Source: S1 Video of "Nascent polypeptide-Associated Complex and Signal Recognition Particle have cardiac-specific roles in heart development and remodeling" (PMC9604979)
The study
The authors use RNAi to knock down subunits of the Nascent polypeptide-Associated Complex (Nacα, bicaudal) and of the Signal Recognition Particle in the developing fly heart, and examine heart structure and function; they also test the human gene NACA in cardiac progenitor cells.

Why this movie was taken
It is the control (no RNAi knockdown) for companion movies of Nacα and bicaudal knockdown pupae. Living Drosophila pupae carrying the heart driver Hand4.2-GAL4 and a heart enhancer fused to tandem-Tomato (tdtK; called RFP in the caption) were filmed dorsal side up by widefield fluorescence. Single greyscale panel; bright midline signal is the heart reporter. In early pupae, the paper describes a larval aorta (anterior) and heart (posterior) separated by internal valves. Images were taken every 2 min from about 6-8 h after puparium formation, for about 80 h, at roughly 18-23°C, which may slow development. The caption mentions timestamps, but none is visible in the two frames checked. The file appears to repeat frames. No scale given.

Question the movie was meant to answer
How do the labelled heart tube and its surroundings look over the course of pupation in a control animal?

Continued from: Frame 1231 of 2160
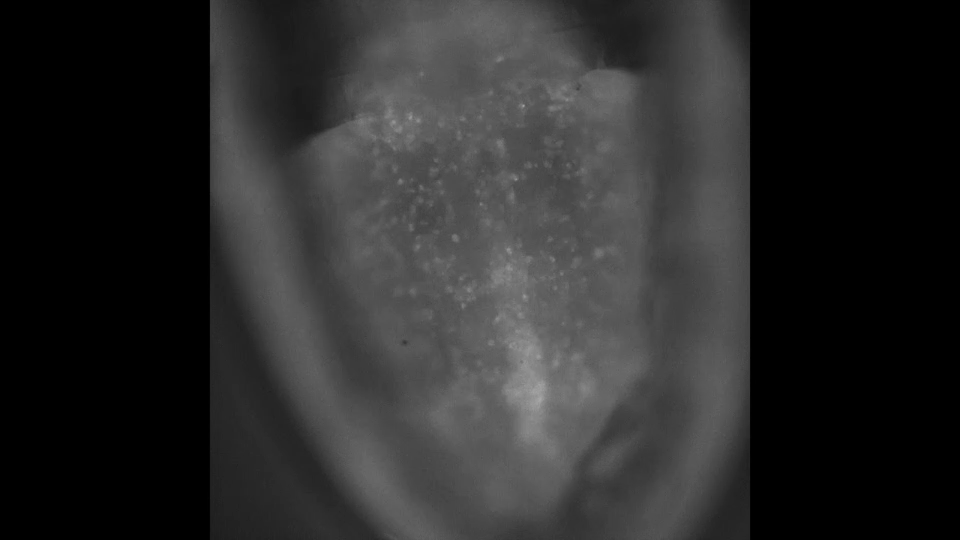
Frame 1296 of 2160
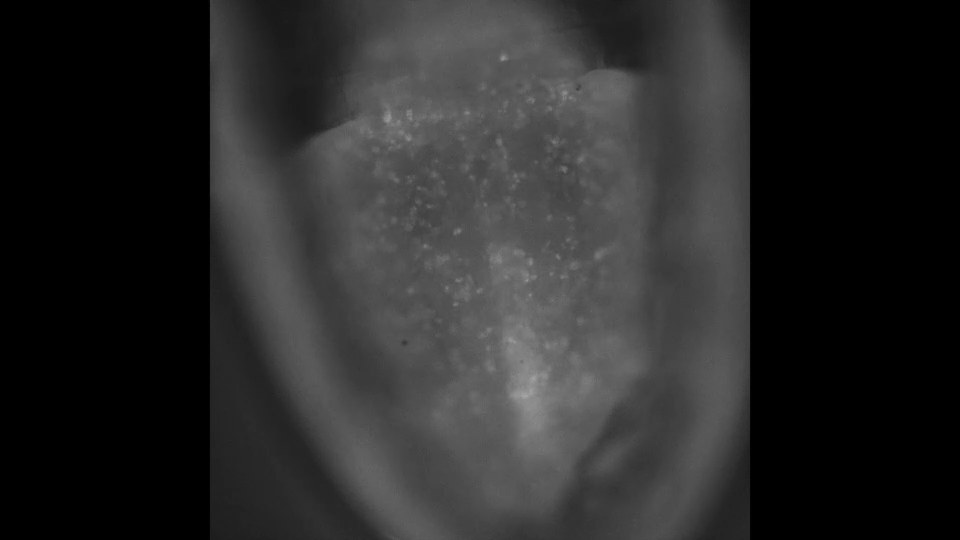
The control heart is holding steady as a continuous midline organ at about 46–48 h after puparium formation. The tandem-Tomato-positive streak keeps its rear end, axis and forward extent for roughly two hours, with only small changes in width and a modest, patchy dimming near the tail. That persistence fits surviving cardiomyocytes, and gives no sign of wholesale heart loss. Other work describes myofibril rebuilding in the remodelled abdominal heart during these later pupal stages, but no walls, lumen or beat are resolved here to test it.

Among the smaller cells, a cluster just beside the front of the streak and a bright body on the opposite flank stay in nearly the same places, while many neighbours shift. My last note was therefore too general in calling the loose cells free in the hemolymph: some are probably attached to tissue or lodged among other cells. They could be settled hemocytes or fat body cells, which cannot be told apart without a marker.

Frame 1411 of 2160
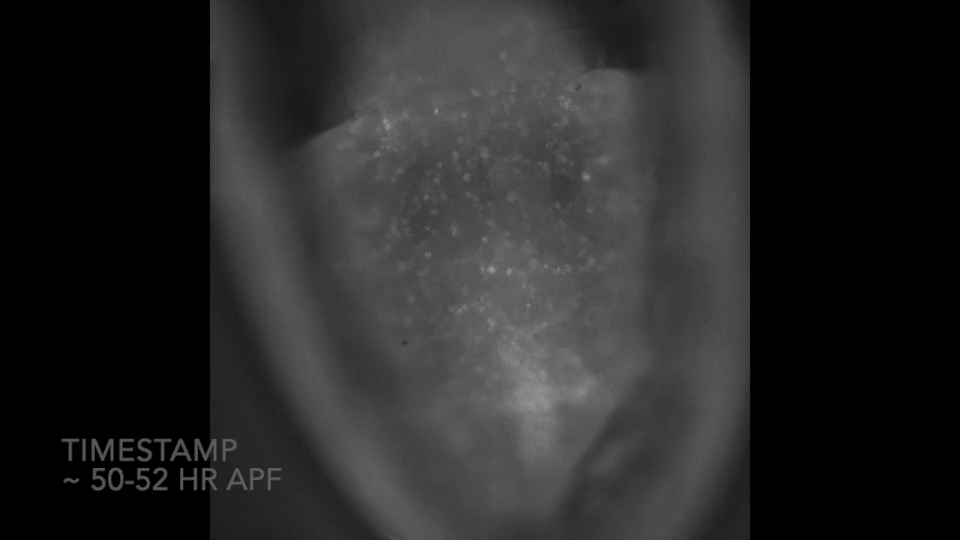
The abdomen is taking on a more segmental arrangement at about 50–52 h after puparium formation, while the midline heart becomes harder to separate from its surroundings. Small cells gradually line up in a transverse row across the midline, just where the front of the streak used to end, and persist there as their neighbours reshuffle. A row this stable suggests cells lodged at a segment border or along a muscle or epidermal fold, supporting my view that some are no longer free. Other work describes adult epidermis and muscle forming in the pupal abdomen, but neither is labelled here.

The tandem-Tomato-positive streak keeps its axis and rear end, but its front spreads into a diffuse glow, and the tail region gains a sideways extension toward one flank. Cardiomyocytes are unlikely to be spreading outward; scattered light from neighbouring fat or pericardial tissue, or a change in depth, is more plausible. The signal therefore supports a surviving heart, but not its shape, adult remodelling or beating.

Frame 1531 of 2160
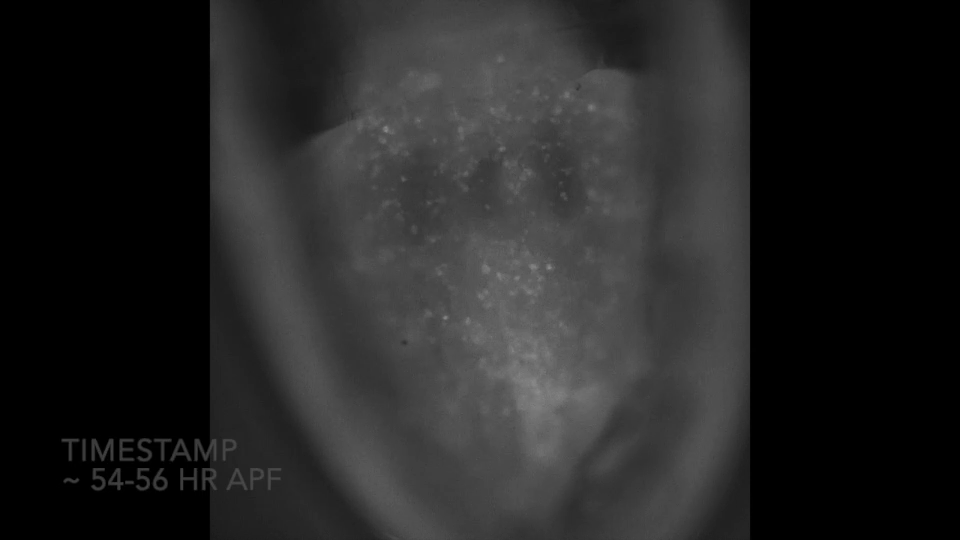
The midline heart region persists at about 54–56 h after puparium formation, while the cells around it rearrange. The transverse row of small cells loosens early and gives way to a scattered cluster over the midline, so I was wrong to read it as lasting segmental order; those cells were probably lodged only temporarily. They could be hemocytes or fat body cells, and nothing here shows them engulfing debris.

Further forward, the dark areas gradually sharpen into separate patches, with a paler, cell-speckled strip between two of them, roughly in line with the tail streak. That strip could be the forward heart or tissue attached to it, with the patches probably being spaces holding fewer fat cells. The tandem-Tomato-rich tail region keeps its axis and rear end but becomes dimmer and more mottled. Shifting tissue cover or depth could explain this, as could lower reporter level; without resolved walls or beating, it is not evidence of cardiomyocyte loss.

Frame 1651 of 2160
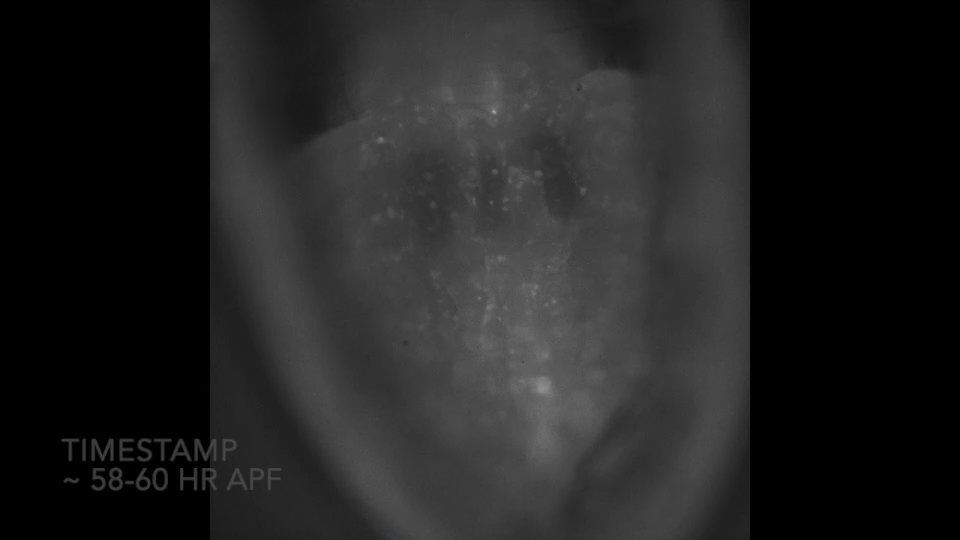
A new pair of bright structures appears at the front of the abdominal midline by about 58–60 h after puparium formation, probably the first clear sign of the adult front heart. Two short lengthwise bands, side by side, emerge early in the interval just ahead of the dark columns and keep their place while neighbouring cells shift; their contrast with the tissue beside them rises by roughly a quarter. Tandem-Tomato returning to remodelled cardiomyocytes could produce this, as could the heart rising toward the surface. Other work describes the conical chamber enlarging during pupal day three (PMC4565115), but paired dorsal muscle or pericardial tissue is not excluded.

The cells scattered over the mid-abdomen become fewer and fainter, and thin lengthwise lines appear there, broadly in line with the tail streak. They could be heart walls, pericardial cell rows or developing dorsal muscle fibres.

Near the tail, the broad tandem-Tomato haze gives way to a compact bright spot with a narrow streak behind it, which then holds its place. This fits surviving cardiac tissue seen through less scattering cover. The dark patches lengthen into columns, the central one bordered by paler strips on both sides. That weakens my earlier choice of a single pale strip as the heart: the central column could instead be a lumen or a gap between tissues. Beating remains unresolved.

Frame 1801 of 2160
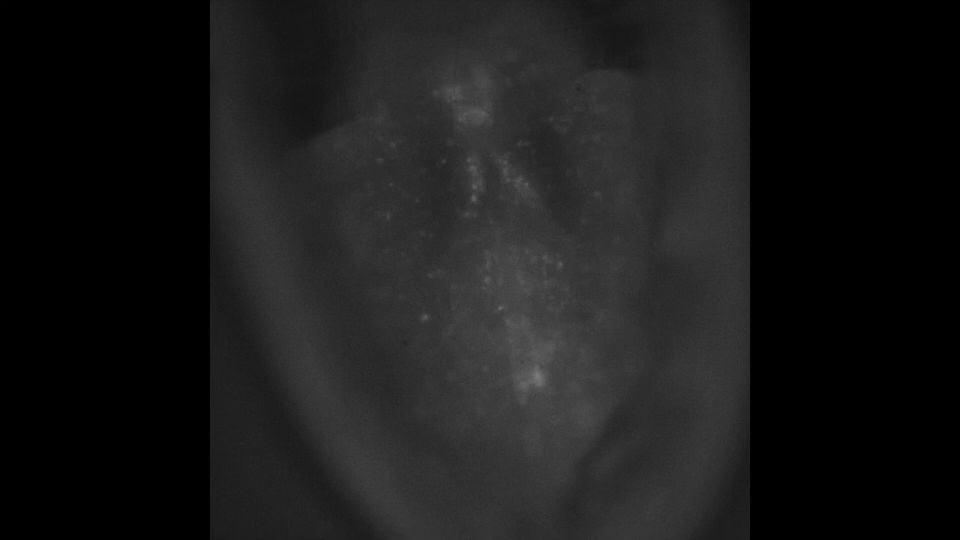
The front of the abdominal heart may be taking its adult form as the movie passes 62–64 h after puparium formation. Two short lengthwise bands at the front midline brighten, become joined across, and end as a compact, cross-banded structure with a rounded rear edge. Surrounding tissue dims meanwhile, so a general brightening cannot explain it. Other work describes a wide conical chamber with circular myofibrils at the front of the adult abdominal heart, and tandem-Tomato in its walls could look like this; a valve, or tissue rising into focus, remains possible.

Just behind it, scattered cells settle into two persistent rows that diverge backward. They are probably hemocytes or fat body cells lodged along heart-associated tissue. Their divergence weakens my suggestion that the dark column between them is a lumen.

Near the tail, the bright spot stays, while the streak behind it fades and patchy signal gathers ahead of it. Loss of rear tissue or changing depth could cause this. Beating remains unresolved.

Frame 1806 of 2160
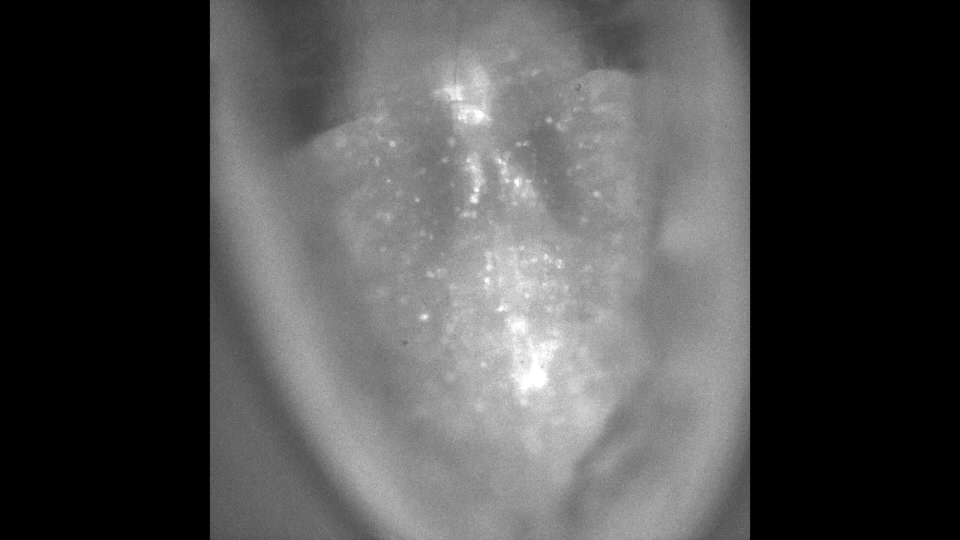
The abdomen and heart did not visibly remodel over this short interval. Everything brightens together, including the pupal case and the area outside it, so this is an exposure or display change and does not show cardiomyocytes making more tandem-Tomato. The contrast of the front structure and of the tail signal with the tissue beside them is the same before and after the jump. Local contrast is therefore a safer guide than brightness, and on that measure the front structure's earlier rise and the fading behind the tail spot were local changes and not effects of overall dimming, although changing depth or cover could still cause them.

The anatomy itself holds. The compact structure at the front midline keeps its place and rounded rear edge, which still fits the front chamber of an adult-type heart without excluding a valve. The two diverging rows of small cells behind it stay put, supporting cells lodged on tissue rather than drifting in hemolymph. Near the tail, patchy signal still links the bright spot to the midline ahead, so part of the posterior heart probably persists. Slight differences within the front structure could reflect beat phase or focus, but no beat is resolved.

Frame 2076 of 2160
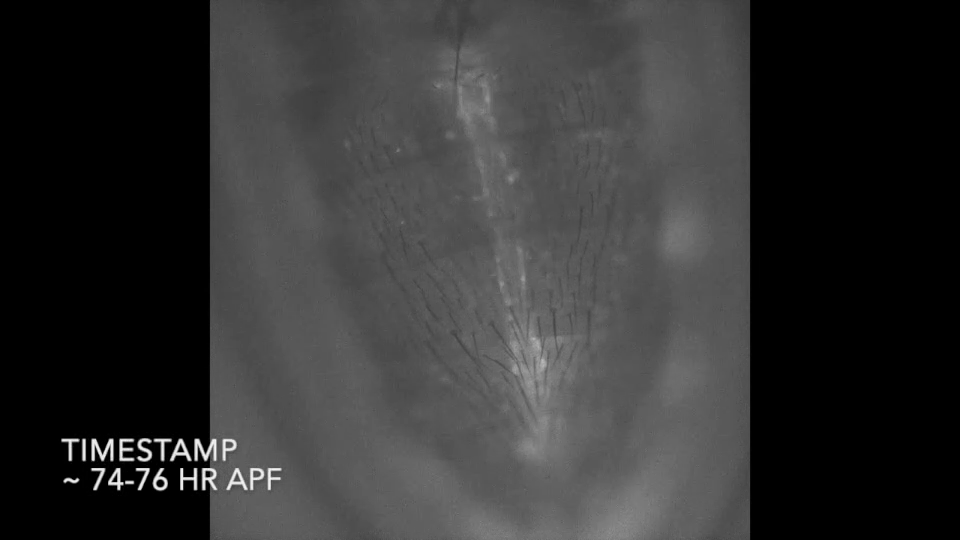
The control heart now reads as a complete adult-type tube while the epidermis above it finishes the adult cuticle, by about 74–76 h after puparium formation. Tandem-Tomato resolves paired walls around a darker lumen in a wide front chamber, which narrows into a slender tube running back to the tail. This supports the conical-chamber reading over a valve, and surviving, remodelled cardiomyocytes over wholesale loss.

The tube clears from its ends inward. The front chamber looks ring-like soon after 66–68 h, paired walls are visible in the rear half by about 70–72 h, and the middle stretch clears last as the two rows of small cells over it thin out, so less covering tissue probably explains much of the improvement. In the rear half the two walls sometimes merge and then separate again, an early hint of contraction, though focus could do the same. Because the tube passes between those rows, I was too quick to doubt that the central column held the heart's lumen.

Apart from one long shaft over the front midline that is dark from the start, bristles darken from about 66–68 h, as scattered short marks that soon become ordered rows. Other work shows shafts grow earlier, so this is probably melanin deposition in existing bristles. Segment borders also sharpen. Overall dimming prevents comparing reporter levels.

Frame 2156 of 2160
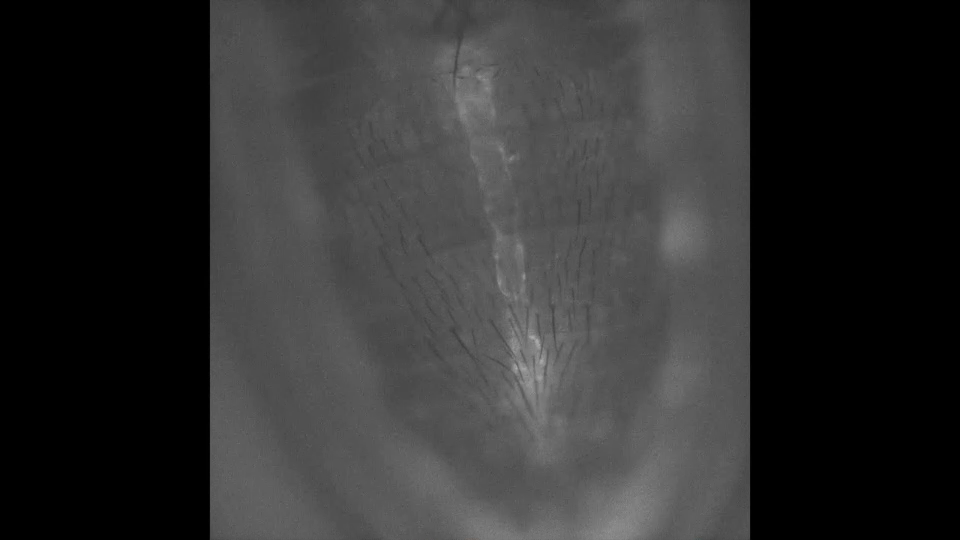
The remodelled heart is probably contracting. Its walls repeatedly draw together and spread apart while the bristles and segment borders shift only slightly. Tandem-Tomato marks a tube that narrows, widens again, closes to a thin streak through the mid-abdomen, then reopens with paired walls around a lumen. Growth would not reverse like this. Images minutes apart would catch arbitrary phases of a beat, so this is the best evidence yet for beating, although it gives no rate or rhythm, and slow pauses, body movement or focus changes could contribute.

When widest, the tube shows chamber-like sections separated by constrictions, with a rounded rear end to one section ahead of the tail. Those constrictions might be valves or ostia, which in other work divide the adult heart. My last note's slender tube behind the front chamber was therefore partly a matter of phase.

The bristle rows persist without clear further darkening, and no emergence is seen. This control retains a continuous heart after the last visible label, 74–76 h after puparium formation.

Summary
The fly heart is a contractile midline tube that pumps hemolymph and is rebuilt during metamorphosis. At the start, about 6–8 h after puparium formation, tandem-Tomato marked paired walls of the larval tube. A bright body then moved backward along the aorta and lodged at the front of the chamber for about an hour. Around 10–12 h the tube shifted backward and crumpled, and movements fitting pupal ecdysis followed for roughly two hours. Between about 18 and 24 h the probable fat body broke into loose cells that, with changing depth, hid much of the heart, although a short two-walled stretch stayed visible near the tail until about 28 h.

From about 30 to 60 h a midline signal persisted near the tail without resolved walls, so cardiomyocyte death and aorta-to-heart conversion, known from other work, could not be followed. Paired bands appeared at the front midline by about 58–60 h and became a compact structure by 62–64 h. Bristles darkened mainly from about 66–68 h. Paired walls then became visible from the ends of the tube inward, and by 74–76 h they enclosed a lumen along an adult-type tube. Its walls closed and reopened, probably in contraction, although the sampling gives no rate.

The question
The movie answers the question partly. It clearly shows the endpoints: a larval tube with paired walls (frames 1 and 6), and a long, chambered midline tube beneath ordered bristles (frames 2076 and 2156). The surroundings are also clear, with flanking tissue giving way to loose cells (frame 511) that later thin out over the heart. Between these stages, frames 991 and 1531 support a persistent posterior midline organ but do not resolve its walls. The captions of the companion movies read the fading larval tube as falling reporter; in this control, covering cells and depth could contribute too. The front signal's late return is measurable against its neighbours and is not an exposure effect. The companion Nacα and bicaudal movies show no comparable long two-walled tube in the late frames examined, but each is one animal, so the comparison is only suggestive.

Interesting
1. Small cells reshuffled for many hours, then settled in two rows beside the front midline by 62–64 h. They may be hemocytes lodging near the heart, as reported in infected adult insects (PMC7688319), or fat body cells. The settling is fairly clear; identity is uncertain. Separate hemocyte and fat-body markers, with cell tracking, would test this.

2. A bright body passed backward along the aorta at about 8 h and stopped where a valve is expected, and the heart was later crumpled yet a midline heart persisted. The body could be a clot carried by reversed flow and held by the valve. The movement is clear; whether the body lay inside the tube is not. Fast confocal imaging of labelled hemocytes with a valve marker would test this.

3. The late tube closed to a thin streak and reopened, with constrictions between sections when wide. These could be beat phases, pauses like those reported for pupal hearts (PMC4565115), and valves or ostia. Wall movement is probable; the constrictions' identity is uncertain. Video-rate imaging, followed by valve and myofibril staining of the same heart, would test both.

